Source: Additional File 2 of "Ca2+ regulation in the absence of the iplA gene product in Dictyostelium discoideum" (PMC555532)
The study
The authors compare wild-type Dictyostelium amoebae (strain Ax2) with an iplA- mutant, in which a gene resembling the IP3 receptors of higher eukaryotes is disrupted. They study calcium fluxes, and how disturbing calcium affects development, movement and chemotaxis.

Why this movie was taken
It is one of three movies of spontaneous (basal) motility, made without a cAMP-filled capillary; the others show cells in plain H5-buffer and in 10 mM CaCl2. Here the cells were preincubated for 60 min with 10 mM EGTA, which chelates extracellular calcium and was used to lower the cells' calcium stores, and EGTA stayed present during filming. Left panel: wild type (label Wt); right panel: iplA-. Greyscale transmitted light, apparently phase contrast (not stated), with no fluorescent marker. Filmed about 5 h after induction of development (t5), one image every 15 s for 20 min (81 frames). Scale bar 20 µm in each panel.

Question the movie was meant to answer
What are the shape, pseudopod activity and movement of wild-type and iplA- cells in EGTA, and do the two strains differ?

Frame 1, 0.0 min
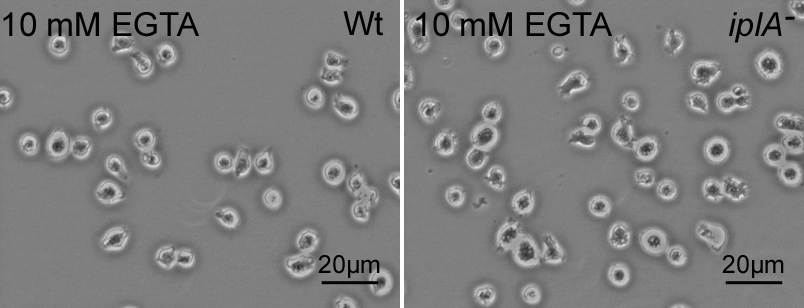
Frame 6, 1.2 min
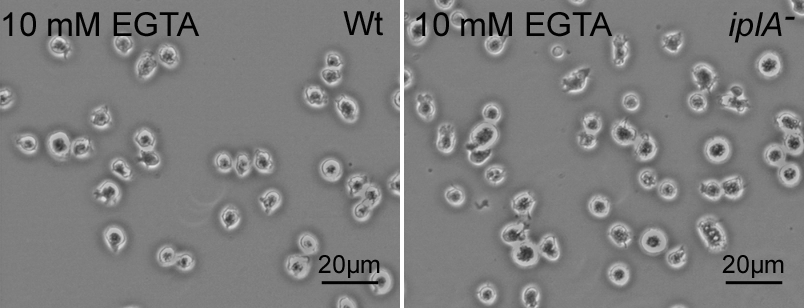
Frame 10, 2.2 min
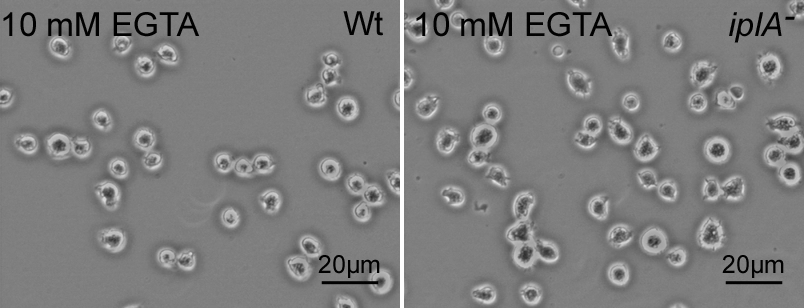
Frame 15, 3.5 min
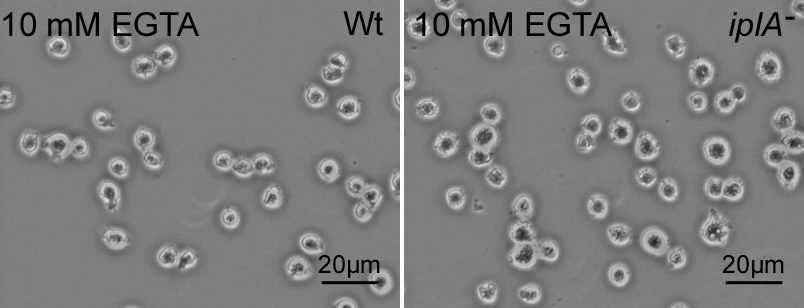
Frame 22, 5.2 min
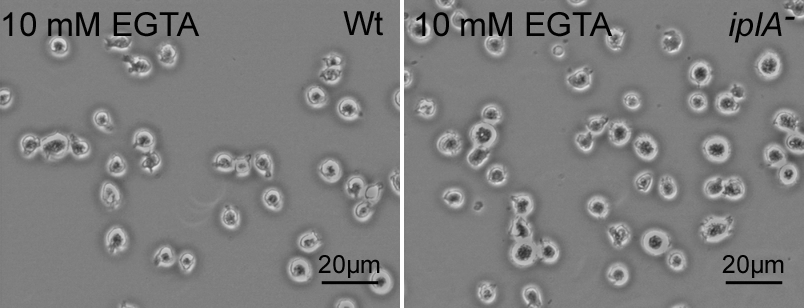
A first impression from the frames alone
One mutant cell flips its long axis by roughly a right angle again and again, at fairly regular intervals. Seen: the cell is broadly upright or tilted until about 4.5 min, crosswise at about 5.2-6.5 min, upright at 8.5-10.2, crosswise at 11.2-13.0, upright at 14.8-16.5 and crosswise at 19.2-20.0. From about 6 min the axis midpoints are roughly 3-4 min apart, and each new axis lies closer to perpendicular than to the old one. The notes record the separate axes but not this alternation or rhythm. Inference: the old poles may stay refractory while the flanks recover, so the next fronts ignite at the sides; or a slow contraction or signalling oscillator resets polarity. A full cycle of about 6-7 min is close to the cAMP oscillation period known for developing Dictyostelium, but no signal was measured. One cell and about five switches could still be chance.

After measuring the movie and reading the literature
One amoeba keeps stretching across its old axis
One large calcium-starved mutant amoeba, staying nearly in place for 20 minutes, changed its stretching direction five times, usually steeply, in a way that resembles a shape oscillation already described in ordinary Dictyostelium but that chance in one hand-picked cell could also give.

The stretching is real, but the regular right-angle rhythm is not established. It is seen in 1 of 36 usable tracks, and correcting for picking that cell leaves p=0.14 to 0.40.

Most cells in EGTA round up and barely move. The largest usable iplA- cell, just above the scale bar, stretches, shortens and stretches again along another axis while its centre stays within about 6 µm. At a modest cut-off it makes five clear stretches and a weak one, with mean axes of 126, 171 (weak), 69, 17, 84 and 18°; from 6 min the intervals are 2.9 to 4.1 min. The axis is anti-correlated with itself after 3.25 min and positively correlated after 6.5-7 min.

Several measurements go against the tidy reading. The five switches are 45 to 78°, averaging 62°; stricter cut-offs give averages of 43 to 48°, which is what random axes would give, and irregular intervals. The first change is a slow turn of a nearly round cell. The last stretch starts 5° from the axis at which the previous one ended, although the cell rounded up and brightened in between. Three of five stretches do start 78 to 87° from the old end axis, with protrusions visible on the flanks.

Nothing comparable was found elsewhere, but the control movies gave only 9 usable tracks. The next two cells in rank, inspected by eye, do not show the pattern. The cell's stretching was not linked to that of its neighbours, so a shared signal has no support; a cell-autonomous oscillator cannot be excluded.

The source paper reports rounding, fewer small pseudopods and random extension; its text and the two figures showing cells in EGTA do not describe a rhythm.

The nearest paper opened, PMC2581918, describes wild-type cells that re-extend pseudopods perpendicular to the long axis, with a period of 2.5-3.5 min, and cells that rotate or switch patterns. This cell may be an instance of that pattern (about 50%), or random reorientation that looks orderly in a selected cell (about 42%). Whether its pace matches depends on how that paper counts a cycle.

Seen: the changing stretches and, at three onsets, flank protrusions. Untested: refractory poles, cAMP, calcium, and any role of iplA or EGTA. What is left as new is at most one iplA- cell in EGTA resembling a known pattern.

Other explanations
(1) Random reorientation after each shortening, looking regular because the most striking cell was picked: about 42%. For: corrected p 0.14-0.40; angle excess vanishes at cut-offs of 1.35 and above; an almost round neighbour (x599 y206) reaches the same uncorrected p, 0.014. Against: 3 of 5 onsets are 78-87° from the old end axis; the autocorrelation returns twice.
(2) cAMP or calcium oscillator: about 5%. For: only the ~6.75-min return. Against: no link with neighbours' elongation was found (15 iplA- cells, max |r| 0.31, p=0.51; all 25, 0.40, p=0.17), though this cannot exclude a cell-autonomous oscillator. No signal was recorded.
(3) Large or multinucleate cell with failed division: about 2%. For: largest usable track (755 px against a panel median of 426). Against: cells of 622 and 610 px stay round. Nuclei not visible.
(4) Artefact: about 1% for the stretches, which are plain in the raw frames. The exact angles do depend on outline and cut-off. A neighbour comes close at 15-16 min, after that stretch had begun.

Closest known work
Nearest: PMC2581918 (opened, passages), Maeda 2008. Same: wild-type Dictyostelium re-extend pseudopods perpendicular to the long axis, called oscillation, with a period of 2.5-3.5 min, alongside rotation, with patterns lasting 10-20 min and switching in one cell; it credits Killich 1993 (not opened). Different: wild type, no EGTA, no iplA- cells; the perpendicular wording is for vegetative cells, and its starved example re-extends 'at certain angles'. Left as new: at most one iplA- cell in EGTA that looks alike.
PMC8666840 (opened, passages): oscillatory cells whose whole perimeter expands and contracts, without alternating axes.
PMC3310873 and PMC2920832 (abstracts only): alternating left/right and de novo pseudopods in migrating cells.
Searches on calcium-depleted or iplA- cells showed no title or opening describing this rhythm.

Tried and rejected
Loose thresholds merged neighbours and broken halos gave false angles (end of); gated convex outlines replaced them. Regular right-angle flips were rejected: angles are 45-78° and depend on the cut-off. As a trait of EGTA cells they were also rejected: pooled switches in other EGTA cells average 14° (wild type, n=15) and 24° (iplA-, n=23), partly from fixed outline bias; in control and Ca2+ cells 27-46°. Four of 36 tracks have p<0.05 by their own AR(1) null: the target, x599 y206 (nearly round, one crosswise stretch), x613 y204 in Ca2+ (irregular, many pseudopods), and x485 y294, which barely elongates and was not inspected frame by frame. iplA- cell x619 y235 stretches twice late on, about 40° apart, without sustained alternation. A link with neighbours' elongation was not found.

